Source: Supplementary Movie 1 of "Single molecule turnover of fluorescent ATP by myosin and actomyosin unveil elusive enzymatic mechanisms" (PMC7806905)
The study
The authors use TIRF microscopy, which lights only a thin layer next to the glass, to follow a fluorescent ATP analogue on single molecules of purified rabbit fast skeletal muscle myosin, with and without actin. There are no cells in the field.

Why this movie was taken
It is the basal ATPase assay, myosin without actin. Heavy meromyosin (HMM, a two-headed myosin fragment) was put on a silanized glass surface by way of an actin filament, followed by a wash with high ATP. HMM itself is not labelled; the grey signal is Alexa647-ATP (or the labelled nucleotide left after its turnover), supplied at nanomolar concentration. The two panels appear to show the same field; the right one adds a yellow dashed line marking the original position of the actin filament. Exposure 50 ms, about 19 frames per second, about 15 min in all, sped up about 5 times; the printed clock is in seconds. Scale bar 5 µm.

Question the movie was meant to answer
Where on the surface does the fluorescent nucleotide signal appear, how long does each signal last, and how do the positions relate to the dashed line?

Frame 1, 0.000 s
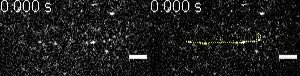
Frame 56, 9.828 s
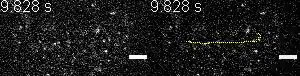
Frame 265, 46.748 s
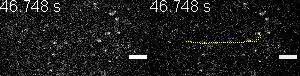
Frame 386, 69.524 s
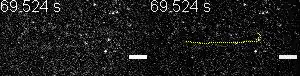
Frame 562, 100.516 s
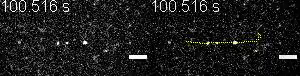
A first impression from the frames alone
Unmarked cluster of reusable nucleotide sites lies on the apparent continuation of the hooked end. Seen: at least three close positions here are lit in most sampled frames from 0 to 903 s (for example 0, 46.7, 154.4, 193.4, 305.8, 383.8, 514.7, 574.5, 696.5, 748.9, 831.3 and 903.1 s). They sometimes appear as a short row or arc, and individual positions refill. Known: HMM was laid down along actin. Inference: the real filament, or a second short one, may have continued past the drawn hook, so some 'off-track' signal could be genuine HMM turnover. A sticky surface patch is the main alternative. If the cluster is HMM, comparing on-line with off-line dwells underestimates how different turnover is from sticking.

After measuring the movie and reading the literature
Refilling nucleotide spots beyond the drawn filament end
A short row of spots off the marked filament path binds fluorescent ATP again and again for 15 minutes; the source paper already plots these spots and puts such off-path signals down to displaced myosin and occasional contamination, and whether an unmarked filament lay there is untested.

What could not be tested comes first. The actin image of this field and any myosin-free movie are unavailable, and the myosin carries no label. So what the cluster is, and how it got there, remain inference.

What is seen is firm. A row of spots and two spots below it stand about 4 to 7 µm from the drawn hook. At least one is lit in 501 of 557 sampled frames, three or more in 74, evenly through the 15 min. Of four well-separated positions, three refill at least 10 times; blank glass gave 0 to 6 events. Noise and drift are ruled out.

Are they myosin? Mean dwell at these four positions is 0.83 times that on the track, but the interval, 0.50 to 1.37, is wide. The paper's ten-event rule is no help in singling them out, because 11 of 14 other off-path spots meet it too. Cluster events are slightly dimmer than track events, and two nearby spots with dwells up to 139 and 374 s look like contamination. I put myosin at about 0.7 and sticking at 0.28.

Did a filament run there? Continuation of the marked one is unlikely. The hook ends pointing up and left, the cluster lies up and right, and the gap holds 25 localizations in its emptiest 10 px, against at least 62 anywhere on the track. A separate short filament remains possible: the row is continuous over 3.4 µm. But it is broader than the track, and its alignment is p=0.02 against uniform scatter, 0.13 once the spot-rich corner is allowed for. Clustering of the main off-path sites is p=0.18. All these tests were made after looking.

Movie 2 offers one analogue: one row past one drawn end, with 4 of 6 bins filled against 0 of 3,000 random overlapping strips, although one strip had more counts in total (Fig. 2b iii). It was picked by eye and shows only that such a row can occur in the assay with actin kept.

The paper covers the main point. It plots this cluster in Fig. 2b ii, attributes off-filament events to detached myosin and occasional contamination, and analyses only filament positions. The first reader's concern about an on-line versus off-line comparison therefore does not bear on its results. A later cardiac paper reports the same kind of off-filament adsorption. What is left is the shape of one row, cause unknown. Interest is low.

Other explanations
1. HMM detached in the rinse and re-adsorbed, clustered by chance (0.4). For: the paper's own statement; clustering of the 17 main off-path sites p=0.18; 10 of these 17 lie upper right. Against: the row is continuous and elongated.
2. HMM left by a separate unmarked short filament (0.25). For: elongated row, while 5 measured single spots are compact; the Movie 2 analogue. Against: row broader than the track; four sites in a strip p=0.02 for uniform scatter but 0.13 when the rich upper right is kept; chosen after looking.
3. The marked filament itself ran on to the cluster (0.05). Against: the drawn hook ends up and left (-3,-3.5 px), cluster lies up and right (5,-20.5 px); the corridor between holds 24 localizations, parallel corridors 8-53; 25 in its emptiest 10 px, against at least 62 in any 10 px of track. A sharp bend or poor decoration is not excluded.
4. Sticky patch or contamination (0.28). For: the authors admit occasional UFOs; nearby (94,4) and (105,51) have 3 and 2 events and dwells up to 374 and 139 s; other off-path spots also refill; ATP binding to BSA is noted (Fig. 5 legend). Against: track-like dwells.
5. Noise, drift or display (0.02 or less): blanks nearly empty, positions fixed.

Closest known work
PMC7806905 (source, opened): plots these spots and gives the general cause. PMC11615843 (opened, passages): cardiac S1L adsorbs at random outside filaments and detaches when solutions are changed; recordings with more than 10 background events per 10 min are discarded. Same kind of off-filament signal, different construct, no row. Left as new: only the row shape of this one cluster, cause untested. PMC4995457 (not opened, abstract): actin fragments on HMM when ATP is added; a lead only. PMC9356070 and PMC6494787 not opened.

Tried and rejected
Came out against a filament: path from hook to cluster, clustering p=0.18, alignment p=0.13 under the regional null, row broader than track. Came out against a special cluster: 11 of 14 other off-path spots also refill at least 10 times; dwell difference from them p=0.06 by position. Correlated blinking: none clear, -0.29 to 0.28. The Movie 2 on/off totals of a check were discarded: they include clock pixels. Changed since the first version: overlapping positions removed from the dwell test, HMM probability lowered from 0.75 to 0.7, filament from 0.35 to 0.3, and interpretation to 'cannot tell'. Exponential rates not fitted, since 1.62 s sampling loses short events.

